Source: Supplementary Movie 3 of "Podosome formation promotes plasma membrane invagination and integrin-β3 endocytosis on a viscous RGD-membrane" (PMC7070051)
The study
The authors plate fibroblasts on a fluid supported lipid bilayer carrying the integrin ligand RGD. The cells gather RGD into micron-sized adhesion clusters, and can build podosome-like adhesions there (an F-actin core surrounded by a ring of integrin and adaptor proteins). They ask how integrin-β3 is taken up at these sites.

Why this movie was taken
To follow two endocytic proteins together with actin and ligand in one live REF52 rat embryonic fibroblast, with no inhibitor or knockdown stated. Four greyscale panels show the same field, left to right: F-actin (UtrCH probe; GFP-tagged according to the figure legend, BFP2 according to the movie caption), DNM2-mCherry (dynamin2, a membrane-fission GTPase), mTagBFP2-CLC (clathrin light chain) and RGD-NA680 (fluorescent neutravidin carrying RGD on the bilayer). Boxes mark two RGD clusters to compare, Zone1 (upper) and Zone2 (lower). One frame every 10 s, printed clock 0 to 700 s. Scale bar 5 µm.

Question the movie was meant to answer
How do F-actin, DNM2, clathrin and RGD signals behave over time at individual adhesion clusters, and do the two boxed zones differ?

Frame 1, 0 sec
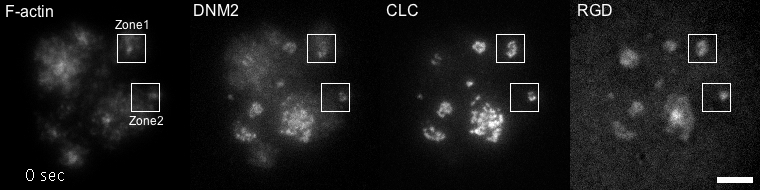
The fibroblast grips a fluid bilayer through integrins, mainly integrin-β3 in this study, that bind RGD. Because the ligand can slide, the cell gathers it into micron-sized clusters but cannot pull against it as on glass. In related work, such low-traction integrin clusters recruit clathrin adaptors such as Dab2. Clathrin then assembles coats that bend membrane inward, dynamin2 cuts the necks, and actin can help pull the membrane in. Actin can also build a podosome-like core at the same clusters, so the movie asks which proteins arrive together, in what order, and whether two clusters behave alike.

At time zero, the adhesions are already established and differ from one another. The large lower cluster carries many clathrin puncta and patchy DNM2 over concentrated RGD, with moderate F-actin, so much of its endocytic machinery is already assembled. The upper-left RGD cluster is the reverse: dense F-actin and diffuse DNM2, but only a few weak clathrin spots, hinting at an actin-dominated state. Zone1 holds RGD, a broken ring of clathrin, DNM2 and a small actin focus. Zone2 has a smaller RGD spot with clathrin, weak DNM2 and barely any actin. One frame cannot show whether any coat is internalizing ligand.

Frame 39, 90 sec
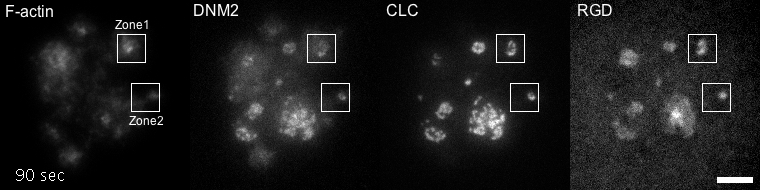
The cell is remodelling actin faster than it is changing its clathrin coats. In the upper-left adhesion, F-actin dims gradually and draws in to a smaller patch with a less distinct centre, while the actin at Zone1 brightens and spreads around its original focus. Bleaching could add to the first change but cannot explain the second, so actin is probably being disassembled at one adhesion and polymerized at another.

Clathrin at Zone1 keeps its broken-ring layout, a little dimmer, with RGD still concentrated there and DNM2 little changed. Actin is therefore growing at a site where coats already exist, without clearly displacing them or visibly depleting ligand. On comparable RGD bilayers the coats that do internalize integrin-β3 last 2 to 25 min (PMC4846324), so 90 s of persistence fits slow individual coats as well as a stable clathrin platform or repeated budding. Zone2 keeps its compact clathrin and RGD spot with weak DNM2 and only faint actin, so the zones now differ mainly in actin.

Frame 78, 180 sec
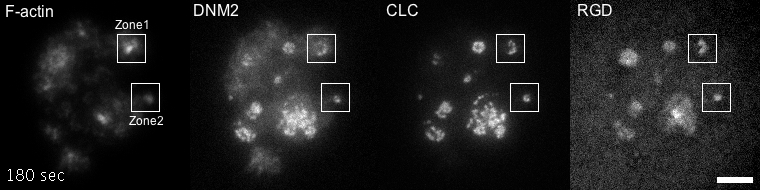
The cell is now building actin at Zone2 as well, while pulling that whole adhesion about 0.7 µm toward the cell centre. F-actin there rises from barely visible to a small discrete spot, and the compact clathrin, DNM2 and RGD signals shift inward together. Because the ligand is free to slide in the bilayer, this probably reflects actin flow or contractility dragging integrin-bound RGD with its coat still attached. RGD persists, so there is no sign yet that Zone2 ligand has been internalized.

At Zone1, actin condenses into a brighter, tighter focus beside the persisting broken clathrin ring, as a core-like assembly would, and RGD begins to thin over that focus. DNM2 rises there by about 30%, brightest in an arc that follows the clathrin rather than the actin. Most of this rise is shared: DNM2 gains nearly as much across the whole cell, so Zone1-specific recruitment is at most modest. A compact actin focus also strengthens in the large lower cluster, where DNM2 rises over largely unchanged clathrin. Diffuse DNM2 follows F-actin at the upper-left and bottom edges, where clathrin is sparse or absent, suggesting a pool associated with actin rather than coated pits.

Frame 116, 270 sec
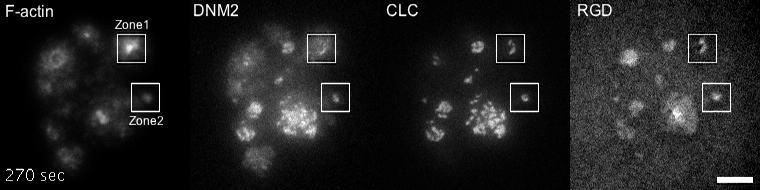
The cell is now building opposite actin arrangements at neighbouring adhesions. At Zone1, F-actin brightens and thickens into the strongest focus in the cell, while the RGD and clathrin beside it thin from a broad broken ring to a narrower, dimmer crescent. RGD and clathrin persist much better elsewhere, so bleaching alone is unlikely. The growing core may push integrin-bound ligand aside, but the crescent does not gain the RGD that the centre loses, so some ligand must leave the cluster, either released into the fluid bilayer or internalized. DNM2 stays at its raised level as an arc along the remaining coats, which puts fission machinery at the rim without showing that it cuts. The clathrin loss weakens my earlier suggestion of a stable platform at Zone1.

In the upper-left adhesion, actin reorganizes into a ring with a dim centre, around an RGD disc that stays filled and carries only weak clathrin. This is not the classic podosome layout, so actin probably clears or depolymerizes in the middle while persisting at the rim.

Zone2 keeps its compact clathrin, DNM2 and RGD spot with weak actin and creeps slightly farther inward, so its earlier actin gain has not grown into a large core.

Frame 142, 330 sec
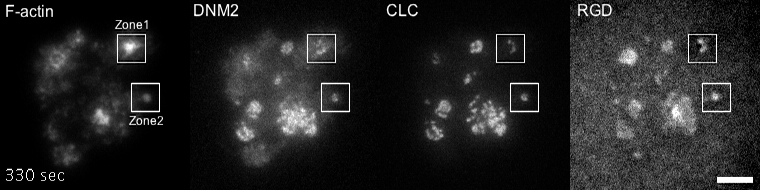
The cell is holding its Zone1 core with little further growth: F-actin stays the brightest focus in the cell, while clathrin remains a dim crescent at its flank. RGD is now below the surrounding bilayer where the core sits, at roughly half its level, with concentrated ligand left in a bordering crescent. That is a podosome-like core with depleted ligand. In other fibroblasts on fluid bilayers, pushing cores exclude RGD without rupturing the bilayer (PMC6800454), so displacement is the likeliest cause of the gap, although the crescent is also losing RGD and removal of some ligand remains possible. DNM2 stays at its raised level around the core without a discrete burst, so fission activity remains unproven.

In the large lower cluster, the compact actin focus strengthens modestly over the densest RGD, so actin there has not excluded ligand as at Zone1. Clathrin and DNM2 remain abundant as puncta shift locally.

The upper-left actin ring becomes patchier over an intact RGD disc, so it is being remodelled without obvious ligand loss. Zone2 keeps its compact clathrin and RGD with weak actin and DNM2, a persistence that argues against wholesale ligand uptake there so far.

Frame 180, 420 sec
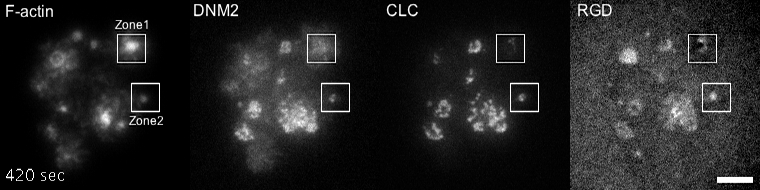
The cell is now starting podosome-like reorganization at several more adhesions. In the small adhesion beside the large lower cluster, RGD changes over about a minute from a filled patch to a ring with a dim centre. Clathrin opens into a ring of puncta, and a small F-actin focus appears in the middle. The same happens in the small adhesion between the upper-left one and Zone1, and a second, small core appears at the outer flank of the large cluster. The rims keep their ligand and coats but do not gain the RGD lost from the middle, so the growing core probably pushes ligand out while some escapes into the bilayer or is taken up at the centre. The adhesion just below shows a fainter version of this.

At Zone1 the actin core persists while clathrin fades almost completely. DNM2 stays at its raised level but changes place: its pattern, which had followed the coats, now spreads over the actin. This strengthens the idea of an actin-associated DNM2 pool, separate from coated pits. In the large cluster, dense RGD becomes patchier at the brightening actin focus, perhaps the start of displacement. The upper-left actin ring sharpens again around intact RGD. Zone2 still retains compact clathrin and RGD, with little actin.

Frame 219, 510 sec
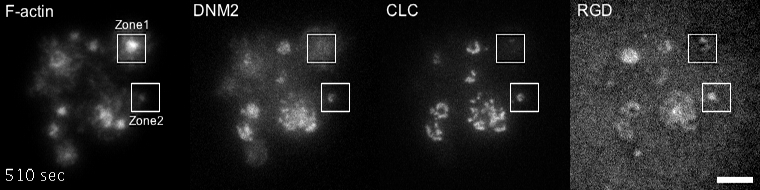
The cell is maturing the two small adhesions beside the large cluster into podosome-like structures. F-actin condenses into a bright, compact focus in the upper one and then in its lower neighbour, where the actin had been diffuse. RGD and clathrin hold a ring in the upper and open into a broken ring in the lower, so ligand and coats remain at the rim as the cores grow, favouring displacement over bulk uptake in this interval. DNM2 fills the upper adhesion's centre as well as its rim. Across the cell, however, DNM2 falls after about 450 s, at Zone1 by about a quarter over the interval, although the Zone1 core is still near its strongest and almost free of clathrin.

The large cluster shows that core formation is reversible. Its main actin focus peaks near 450 to 480 s, and RGD beneath it falls from clearly denser than its surroundings to below them. Within about 30 s the focus then weakens and disperses, and RGD begins to refill the same place. A second core at the cluster's outer flank keeps brightening over a small RGD gap, so the switch is local even within one adhesion. At the cell's bottom edge, actin condenses as DNM2 draws in and dims. Zone2 keeps its RGD and clathrin, with only faint actin, so the zones remain opposites.

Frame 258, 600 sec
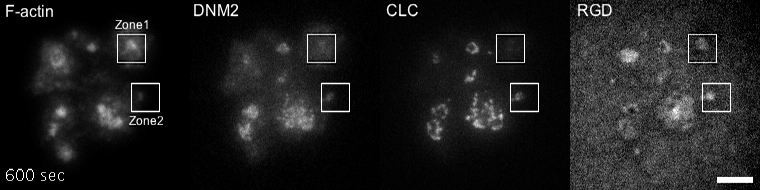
The cell is now dismantling its Zone1 core, so this podosome-like actin is reversible. F-actin declines throughout the interval, losing more than a third of its peak and turning into a diffuse patch, while RGD refills the former gap and rises above the surrounding bilayer. The return of ligand as actin falls fits a core that had physically excluded it, although fresh mobile RGD could also diffuse in after earlier uptake. Clathrin does not return with it, and DNM2 keeps falling there and across the cell.

Beside the large cluster, the upper small adhesion keeps its actin core over an RGD hole that is now darker than the surrounding bilayer. Its clathrin ring opens into an arc and its RGD rim weakens, much as Zone1 did earlier, so displacement may be joined by some local uptake or rim dispersal.

At the cell's bottom edge, DNM2 roughly halves, more than in the cell as a whole, while the actin focus stays bright. This qualifies my actin-associated pool: DNM2 does not simply scale with F-actin. In the large cluster, actin resettles into two foci flanking a dense RGD centre that has refilled. From the small adhesion nearest Zone1, a clathrin spot with weak RGD separates and slides away in the adhesion plane, so it looks more like a coated cluster fragment than an internalized vesicle. Zone2 still keeps compact clathrin and RGD with faint actin.

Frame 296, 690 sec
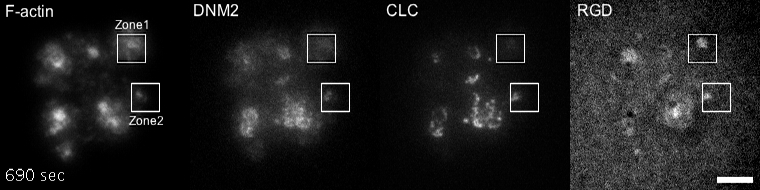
The cell is letting ligand regather at Zone1 as the actin core disperses. RGD there sharpens from a faint patch to a compact bright spot on the former core site while F-actin stays weak and diffuse, and clathrin remains nearly absent. This confirms the refilling and favours reversible exclusion, although new ligand gathered from the bilayer would look the same, so earlier uptake is not ruled out. Clustered ligand alone does not rapidly recruit visible coats; on similar bilayers Dab2 also joins integrin-β3 only some 90 s after clustering (PMC4846324).

Other adhesions are moving the opposite way. In the small adhesion between the upper-left one and Zone1, the existing actin core strengthens while the clathrin ring opens into an arc, losing about half its signal, and RGD fades, much as Zone1 did earlier. Beside the large cluster, the upper core keeps its RGD hole as rim and clathrin weaken. Inside the large cluster, the two actin foci persist beside small RGD gaps around the dense centre.

In the upper-left adhesion, actin stops being an even ring and gathers into a bright focus at one edge of the RGD disc, where RGD falls to or below bilayer level. This is probably a new core starting at the disc's margin, with the rest of the ligand still in place. Zone2 keeps compact clathrin and RGD with only a faint actin spot as it creeps inward, so bulk ligand removal is not evident; turnover of individual pits remains unresolved.

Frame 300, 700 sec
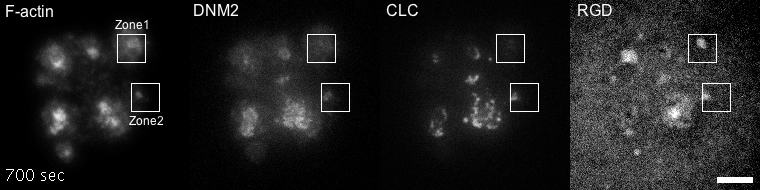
The cell holds nearly the same adhesion states over these last 10 seconds. Zone1 keeps its regathered RGD with diffuse F-actin and almost no clathrin, while Zone2 keeps compact clathrin and RGD with a faint actin spot. The RGD hole beside the large cluster looks shallower, but RGD contrast shifts across the whole field, so I would not call this refilling. The upper-left adhesion keeps its bright actin focus over a small RGD gap at the disc's edge.

Over the whole movie, Zone1 gained an actin core as clathrin and RGD declined, then lost the core and regained ligand without visible coats. Zone2 stayed clathrin-rich and actin-poor while sliding about 2.4 µm inward. Adhesions can therefore shift from coat-rich to actin-core states, probably excluding ligand reversibly, though the Zone1 rim never gained the RGD its centre lost, so part of it left the cluster by release or uptake. DNM2 at Zone1 rose with the core, moved from the coats to the actin as clathrin vanished, and then fell before the core did; much of its rise and fall was shared by the whole cell. These frames do not resolve scission or ligand uptake, so endocytosis at either zone remains unproven here.

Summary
The fibroblast gathers mobile RGD through integrins into clusters that switch between coat-rich and actin-core states. At 0 s, most clusters carry clathrin and DNM2, while the upper-left one is actin-rich and coat-poor. At Zone1, F-actin condenses by 180 s beside a broken clathrin ring as DNM2 rises. By 420 s the actin core is strong, clathrin is almost gone, RGD forms a crescent beside a dark gap, and DNM2 has moved from the coats to the actin. The core weakens from about 500 s, RGD refills its site over the same period, and by 690–700 s a compact RGD spot sits there without visible clathrin. Zone2 instead slides about 2.4 µm inward while keeping its clathrin, DNM2 and RGD, with little actin. Small adhesions beside the large cluster and near Zone1 build cores from about 360–420 s as RGD and clathrin open into rings, then weaken. Within the large cluster, RGD thins under an actin focus by 470–490 s and refills by 530 s as that actin falls. Growing actin probably excludes ligand reversibly, and some ligand also leaves by release or uptake. Clusters switch at different times, so control appears local.

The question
Largely answered for order and zone difference, not for mechanism. At Zone1, actin rises from 90 s as clathrin and RGD decline. DNM2 climbs about 60% by 240 s, then stays high to about 450 s; the whole cell gains about 40%, so only part is specific to Zone1. DNM2 follows the clathrin until about 300 s, spreads over the actin by 400 s, and falls before the core does. Zone2 keeps a compact clathrin and RGD spot with DNM2 and faint actin throughout, with some gradual clathrin dimming. RGD at Zone1 loses about three-quarters of its excess over the bilayer by 450 s, against about a third at the upper-left disc, and its rim gains none. Sideways shift within the cluster is therefore not the whole story. In a companion movie of the same study, RGD at a boxed podosome falls in the adhesion plane and rises 1–2 µm above it, which supports uptake; this movie has one plane and cannot show it. Nor does it show whether DNM2 cuts necks or whether actin causes the coat loss. Two zones in one cell cannot establish generality.

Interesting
1. Zone1 RGD regathers on the former core site without visible clathrin (510–700 s). Clustered ligand may be insufficient for coat recruitment, or recruitment may lag. I am fairly sure of the pattern, though bleaching could hide weak coats. Image longer with labelled integrin-β3 and Dab2, and photobleach Zone1 RGD to learn whether ligand slides in.

2. DNM2 changes partners at Zone1: it follows clathrin to about 300 s and F-actin by 400 s, with little change in amount. It may serve clathrin-independent membrane uptake or organize actin; in Src-transformed fibroblasts dynamin is found throughout podosome cores and their actin cloud (PMC3857171). I am fairly sure of the switch but not its function, since DNM2 fades at the bottom edge while actin stays bright. Compare membrane-binding and actin-binding DNM2 mutants, with a membrane marker.

3. The upper-left adhesion carries an actin ring around a filled RGD disc (about 200–500 s), the reverse of a podosome. By 690 s actin gathers at one edge of the disc, over a small RGD gap. Ligand-dense centres may resist core assembly, so that it starts at the margin. This is tentative, from one adhesion. Track integrin, Arp2/3 and myosin II there, then inhibit each actin regulator.

